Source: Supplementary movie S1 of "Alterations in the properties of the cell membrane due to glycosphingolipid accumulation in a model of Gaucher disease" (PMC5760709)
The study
The authors differentiate human THP-1 monocytes into macrophages with PMA, with or without conduritol B epoxide (a glucocerebrosidase inhibitor that induces a Gaucher-type phenotype), and compare the properties of their plasma membranes.

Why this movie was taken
It is an example image sequence from the FRAP (fluorescence recovery after photobleaching) experiments. Confocal imaging at 37 °C, 60× oil objective; a membrane region about 1 µm in size is bleached. Grey is fluorescence of a membrane lipid analogue or a fluorescent fusion protein (TR-DHPE, Bodipy FL-GM1, GFP-GPI, ErbB2-mYFP or TrfR-GFP); which one, and whether the cell is control or inhibitor-treated, is not stated. Single panel with analysis overlays: blue lines outline the membrane mask, found by watershed segmentation in every image; the green box outside the cell is presumably the background region and the red box on the membrane the bleached region. 100 frames; frame interval and scale not given.

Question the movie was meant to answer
How does fluorescence in the marked membrane region change over time around the bleaching pulse, compared with the rest of the membrane?

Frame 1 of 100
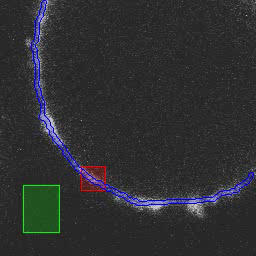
The plasma membrane of a THP-1-derived macrophage is cut here in optical cross-section, so a continuous lipid sheet appears as a thin curved line around a dark cytoplasm. Its lipids and proteins normally wander sideways within the bilayer, at speeds set by lipid packing, crowding and, especially for transmembrane proteins, the actin cortex beneath. Blocking glucocerebrosidase makes glucosylceramide accumulate, which could change that packing, though this cell may be treated or control. Bleaching about 1 µm of membrane will destroy fluorophores without removing the molecules carrying them. Any recovery should then come mainly from unbleached probe diffusing in along the contour and from membrane above and below the focal plane; its rate reports mobility, its extent the mobile fraction.

For now the membrane is unbleached, and the probe is plainly visible through the marked segment. The interior is nearly as dark as the medium, so the probe lies mostly at the surface, with little in endosomes within this plane. Labelling is uneven. One flank is brighter, and between it and the marked segment lies a stretch that is already thinly labelled, so its dimness owes nothing to the pulse. Fuzzy patches, and a small tuft higher on the flank, project outward beyond the membrane mask. These are probably folds or ruffles stacking extra membrane into the optical section, although local probe enrichment cannot be excluded.

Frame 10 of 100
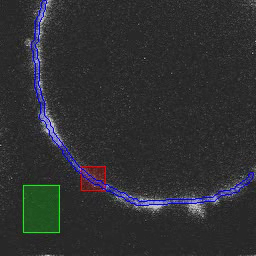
The marked membrane loses more than half of its probe fluorescence to the bleaching pulse, all between frames 3 and 4. The bright flank, the thin stretch beside the segment and the outward folds keep their signal across the same step, so local photobleaching explains the drop better than a focus shift, membrane retraction or bleaching of the whole cell.

The lipid sheet itself should remain continuous there, carrying dark probe molecules that now exchange with fluorescent ones from either side and from membrane out of plane. That exchange already shows. From frame 4 to frame 10 the segment brightens gradually and regains about a fifth of what it lost, while the neighbouring stretch and the flank stay level. The gain is too small to be obvious in any single frame, but it is what the arrival of unbleached probe should look like, and at least part of the probe must therefore be mobile. The fluorescence left at frame 4 could reflect incomplete bleaching, or molecules that diffused in before that image was taken. Whether the rest will return cannot be said from this early rise.

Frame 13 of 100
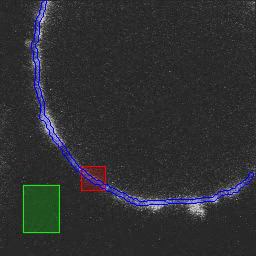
The bleached membrane is still refilling slowly: its average over frames 11 to 13 is a little above that at frame 10, bringing the return to about a quarter of the loss. A step this small is within the flicker of single frames and shows only as a continuation of the rise since frame 4. The segment remains clearly weaker than the bright flank and the stretch bearing the folds, so most of the bleached probe has not yet been replaced.

The weak signal runs on past the marked segment toward the bright flank. Most of that stretch was equally thin at frame 1, so it reflects sparse labelling there. At most a short length next to the segment shares the bleaching loss, as would be expected from stray bleaching light or bleached molecules spreading during the pulse.

The probe-labelled contour keeps its curve, with no sign of the macrophage pulling membrane through the segment. Lateral exchange is therefore the simplest reading of the early gain. Around frame 13 the larger fold begins to brighten, an early hint that the optical section may be shifting.

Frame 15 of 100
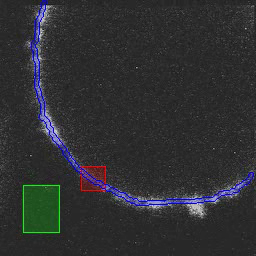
The optical section through the macrophage is probably shifting. The larger fold gains signal, the small tuft on the flank fades, and the thin stretch beside the bleached segment and the far end of the contour brighten together. An empty-looking strip opens along the upper edge at frame 14 and widens at frame 15, as expected if the cell or stage drifts and each image is shifted to realign the membrane. Such realignment corrects sideways drift but not focus. A slightly different height through folds and leaning membrane would brighten some places and dim others at once, with no active movement by the cell.

The bleached membrane holds the part of its fluorescence that it had regained and stays well below the bright flank. Any small gain over these two frames cannot be credited to diffusion, because never-bleached membrane brightens at the same time.

The mask outline is drawn identically in every frame, so its steadiness says nothing about the cell. The better evidence that the membrane keeps its shape is the probe signal itself, which still follows the same curve.

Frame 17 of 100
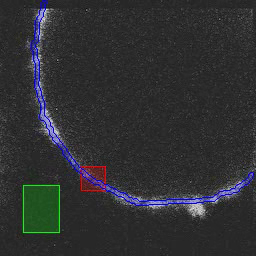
The change of optical section goes on. Over these two frames the larger fold fills out and brightens further, the flank tuft fades further, and the thin stretch beside the bleached segment gains signal, while the empty upper strip widens. One shared shift in focus or tilt explains all of this better than separate movements of a fold, a tuft and the probe.

The bleached membrane looks brighter at frame 17, but that is a single high frame, and the never-bleached stretch next to it brightens as well. Most of this rise therefore probably comes from the new slice and not from probe diffusing in. What stands on firmer ground is the earlier return, made while the rest of the contour was steady. The segment is still well short of its starting signal, and without a frame interval its rate of return cannot be turned into a mobility.

The probe signal still follows the same curve around the cell, so the macrophage shows no retraction or spreading here.

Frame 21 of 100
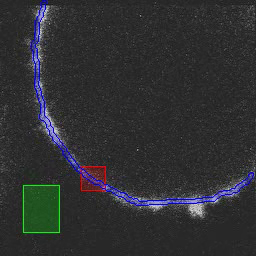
The macrophage reaches the furthest point of its drift and starts back: the empty upper strip is widest around frames 18 to 19 and narrower by 21. The larger fold stays full and bright, the flank tuft stays faint, and the thin stretch beside the bleached segment is near its brightest. That stretch was thinly labelled before the pulse, so its extra signal now is better explained by a different height of membrane entering the section than by diffusion from the bright flank.

The bleached membrane keeps what it had regained, roughly a quarter to a third of its loss, and remains well below its starting level. Part of this may be borrowed from the changed slice. The bleaching beam probably also darkened this upright membrane wall for some height above and below the focal plane. Replacement molecules would then come mostly from either side along the contour, with less supply from out of plane than I first suggested.

Neither the fold nor the contour shows directed movement that would count as active ruffling.

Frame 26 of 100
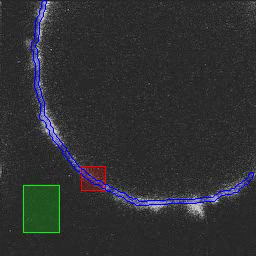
The macrophage drifts back toward its first position and the earlier optical section returns with it. The empty upper strip closes, the larger fold loses its extra signal and looks tapered again, the flank tuft brightens, and the thin stretch beside the bleached segment fades back. This reversal supports a change of slice over growth or collapse of any of these structures. It also argues against an inward diffusion front from the bright flank, which should have kept advancing.

The bleached membrane gives up little of its gain as the section returns. It dips within the flicker but remains brighter than just after the pulse, so much of the return is genuine refilling by unbleached probe. Most of the loss still persists. The bright flank shows no matching decline, and none would be expected by eye if only a few molecules had left such a large reservoir.

The fold stays attached at the same place throughout, with no steady extension or retraction.

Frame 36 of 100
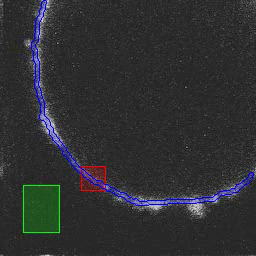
The bleached membrane can now be compared fairly with its state just after the pulse, because the thin stretch beside it and the tuft are back near their starting signals. On that footing it has regained about a third of its lost fluorescence, and the gain has nearly levelled off. Fluorescent probe has therefore entered the segment, so part of the population is mobile. The missing two thirds could be an immobile pool, a slower one, or probe held behind some barrier to exchange. The return was too gradual and weak to see frame by frame.

The gain is spread across the segment, with no bright edge creeping in from the flank. Diffusion over so short a distance, or supply partly from above and below the plane, would both look like this.

The larger fold loses a little more signal as the section settles, on an unchanged base. Its outline looks tapered in some frames and blunter in others, but without a lasting trend. The bright flank keeps its signal, so imaging itself bleaches little. The rest of the contour keeps its curve, giving no sign that the macrophage is spreading or retracting here.

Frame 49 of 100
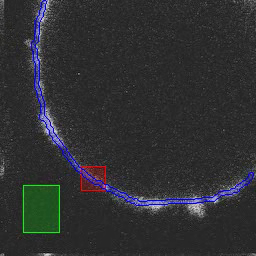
The bleached membrane has reached a plateau: over these thirteen frame steps it holds the roughly one third of its loss that came back earlier, with no further rise beyond the flicker. The thin stretch beside it also stays level, and the border with the bright flank does not advance. Recovery that begins promptly and then stops short is what a mobile fraction alongside a pool that exchanges very slowly or not at all would produce. In other cells at 37 °C, a lipid analogue, a GPI-anchored protein and a transmembrane protein were each about 90% mobile, with diffusion coefficients near 0.5 to 2.5 µm²/s [PMC3325267]; such probes would refill a micrometre-sized spot within about a second. Either this probe is more restrained or some exchange occurred before the first image after the pulse. Without the frame interval, this remains a guess.

The larger fold keeps its base and its lean away from the bleached segment. Its outline narrows and broadens from one frame to the next, but its average shape does not change, so these frames do not show it swaying. Bright scraps at the lower and outer edges line up with the cut ends of this contour, so they are probably wrapped-around membrane from image alignment, not neighbouring cells.

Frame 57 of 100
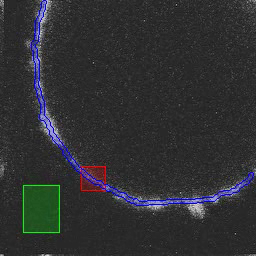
The bleached membrane holds its plateau through these eight frame steps, about a third of its loss regained, with no gain in the marked segment or the thin stretch beside it that outlasts the flicker.

The bright flank is informative because it also stays nearly the same: its excess signal does not spread along the contour. A real local excess of freely moving probe should even out over time, so this patch is probably folded or tilted membrane that puts more bilayer into the optical section, which diffusion would not erase. In other cells, surface folds alone can make evenly spread molecules look clustered [PMC11217499]. Slow or trapped probe would also preserve it, and would fit the unrecovered part of the bleached segment.

The larger fold keeps its base and its lean away from that segment, varying little in outline. The small tuft higher on the flank is still there, as it was at the start, and is probably a lasting projection of the surface; the faint fuzz beneath it comes and goes within the noise.

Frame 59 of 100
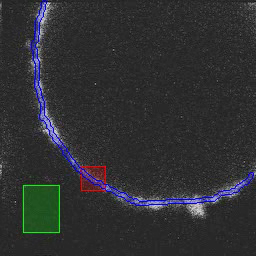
The optical section seems to begin shifting again. By frame 59 the larger fold and the far end of the contour gain signal and the flank tuft weakens, the same combination that accompanied the earlier drift. The fold keeps its base and its lean away from the bleached segment, so more of its membrane is probably entering the section without the fold itself moving, perhaps still held by actin, which is not labelled here.

The bleached membrane is slightly brighter at frame 59, as is the never-bleached stretch beside it. Two frames of shared brightening do not amount to renewed diffusion, and the plateau reading stands.

A little signal appears on the cytoplasmic side of the mask at the fold's base in frames 58 and 59, while the upper flank shifts slightly outward. Opposite shifts on two sides of the cell fit a small offset between membrane and mask better than probe being internalised.

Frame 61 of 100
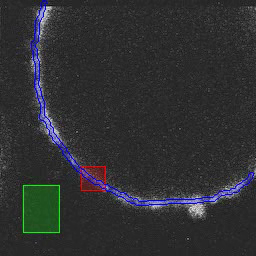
The larger fold looks fuller and rounder by frame 61, while the flank tuft fades and the empty upper strip reopens. The same trio appeared together during the first drift, around frames 14 to 21, and reversed when the cell came back. The macrophage is therefore probably being cut at a slightly different height, exposing a broader part of the same fold. Pinching off is a weak explanation, because the fold gains signal without leaving the membrane, and an apparent narrow neck in a single noisy frame cannot show separation.

The bleached membrane brightens slightly, but the thin stretch beside it and the far end of the contour, neither of which was bleached, brighten too. The change of section explains this better than new delivery of fluorescent membrane, whether from the fold or by diffusion. The segment is still well below its signal before the pulse.

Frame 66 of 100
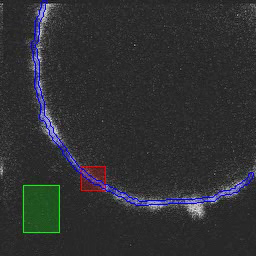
The larger fold remains part of the macrophage's surface. From frame 62 to 66 it stays full and broad on the same base; it looks slanted in one frame and compact in the next, but the alternation has no memory from frame to frame and is probably noise at its faint edges. Pinching off becomes still less likely. Its fullness fits the displaced optical section, since the flank tuft is at its faintest here and only begins to return as the empty upper strip narrows.

The bleached membrane sits a little higher than on its plateau through these frames, and so does the thin stretch beside it. That stretch stays raised to frame 66, with no border creeping from the bright flank, so this is a shared change of slice and not an inward diffusion front. Allowing for it, the segment has still regained only about a third of its loss. The bright flank keeps nearly all its excess, consistent with a standing membrane fold or with slowly exchanging probe; these frames do not decide between them.

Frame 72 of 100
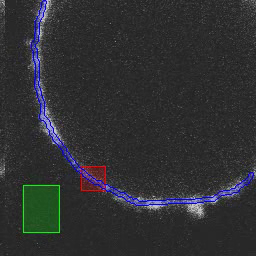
The small tuft on the macrophage's flank comes back into view. It was there from the first frame, faded during both excursions of the field, and brightens again between frames 66 and 68 as the empty upper strip closes. A lasting microvillus-like projection or ruffle edge that moves in and out of the optical section fits this history better than new growth; any supporting actin is not labelled. The larger fold loses some of its extra signal over the same frames, as it did on the first return.

The bleached membrane settles back to its plateau together with the thin stretch beside it, confirming that their recent brightening was mostly a change of slice. About a third of the loss remains regained, with no further refilling. The field also moves sideways, as the widening strip along the outer edge shows, so the section may not return exactly to its earlier height.

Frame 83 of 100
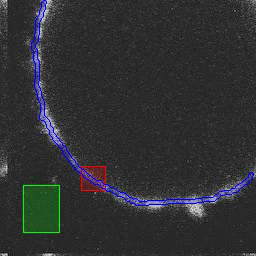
The bleached membrane stays on its plateau over these eleven frame steps, with about a third of its loss regained and nothing further added. The thin stretch beside it stays dim, and the lower border of the bright flank does not advance toward either. So long a plateau after a prompt partial return argues that the mobile probe has already exchanged. The remaining deficit would then belong to probe that is immobile or exchanges far more slowly. Continued bleaching by imaging is a poor explanation, because the unbleached flank barely loses signal.

The small tuft on the flank persists through about frame 79, then becomes slightly fainter at 81 and 83, while the larger fold gains a little signal on its unchanged base. These two have moved in opposite directions throughout, so a slow change of optical section, as the field continues to drift sideways, is more likely than flattening of the tuft. A faint speck outside the cell appears only at frame 83, too briefly to call a shed vesicle.

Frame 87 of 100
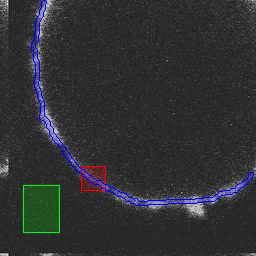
The bleached membrane brightens slightly over these four frame steps, but so do the thin stretch beside it and the far end of the contour, so the gain belongs to the section being imaged and not to the segment. The stretch still meets the bright flank at the same place; a diffusion front moving in from the flank should blur or move that border toward the marked segment. The probe's partial recovery therefore remains where it levelled off, with most of the deficit left.

The small tuft on the flank is faintly visible at frame 85 and barely so by 87, while the larger fold stays bright on the same base with the same lean. This is again the pairing seen when the section shifts, so the tuft has probably slipped partly out of the section without flattening. The speck outside the cell is already gone at frame 84 and does not return, so it gives no evidence of vesicle shedding.

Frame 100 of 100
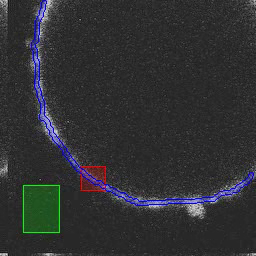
The bleached membrane ends the movie partly refilled: it has regained about a third of the fluorescence lost to the pulse, nearly all of it early, and these thirteen frame steps add nothing once the brightening shared with never-bleached membrane is allowed for. The lower border of the bright flank stays where it was. Part of the probe is therefore mobile and has exchanged. The remaining deficit could be an immobile pool or one that exchanges far more slowly. Turning this into a diffusion rate, or linking it to glucosylceramide, would need the frame interval, the probe and the treatment, and many more cells.

The small tuft on the flank is faint but still present to the end, brightest at frame 100, and the larger fold stays full and blunt on the same base with no sign of detaching. Both look like lasting projections of the macrophage's surface, with the optical section still displaced from where it began.

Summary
A macrophage's plasma membrane is a continuous, fluid sheet. Bleaching darkens the probe there without removing it, so fluorescence returns mainly as intact molecules diffuse in from neighbouring membrane. Here the marked segment loses more than half of its signal between frames 3 and 4. It regains about a fifth of that loss by frame 10 and about a third by frames 28 to 36, then holds a plateau to frame 100. Part of the probe is therefore mobile; the rest is immobile or exchanges much more slowly. The return is too gradual to stand out in single frames. The thin stretch beside the segment was already thin before the pulse.

The rest of the contour keeps its curve and the bright flank nearly all its signal, so bleaching is local and imaging itself bleaches little. The field drifts throughout and is realigned. Around frames 14 to 21 and 58 to 66, and again late in the movie, the larger fold, the thin stretch and the far end of the contour brighten while a small flank tuft fades. These linked changes most likely mark a different optical slice.

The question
The movie answers it in outline. Fluorescence in the marked membrane drops sharply between frames 3 and 4, rises over the next 10 to 20 frames or so, and levels off well below its start. The bright flank shows neither the drop nor the rise. Small later rises in the segment, near frames 58 to 66 and from 84 on, are shared by never-bleached membrane and should not be counted as recovery; allowing for them, about one third of the loss returns.

This estimate comes from one cell, with overlays covering part of the membrane. Without the frame interval, probe and treatment, the movie gives no diffusion rate and says nothing about the effect of glucocerebrosidase inhibition.

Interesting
Recovery stops early. In other cells, similar lipid and protein probes were about 90% mobile [PMC3325267], so a return of one third is low. A real immobile pool is one explanation; fast exchange before the first post-bleach image, which would reduce the visible recovery, is another. Bleaching the same segment a second time would test it: an immobile pool, already dark, should leave a nearly complete second recovery.

The bright flank keeps its place throughout. Folded membrane would explain this, as would trapped or slowly exchanging probe; I favour folding, with moderate confidence. Surface folds can mimic clustering in other cells [PMC11217499]. A second membrane dye and a z-stack would test it: folding should brighten both dyes equally.

The fold and the tuft change in opposite directions with the drift, and both last the whole movie. I am fairly sure they are lasting projections that the section cuts at changing heights, and I see no good evidence that either moves actively. Fast z-stacks with focus lock and an actin label would show whether any movement remains.

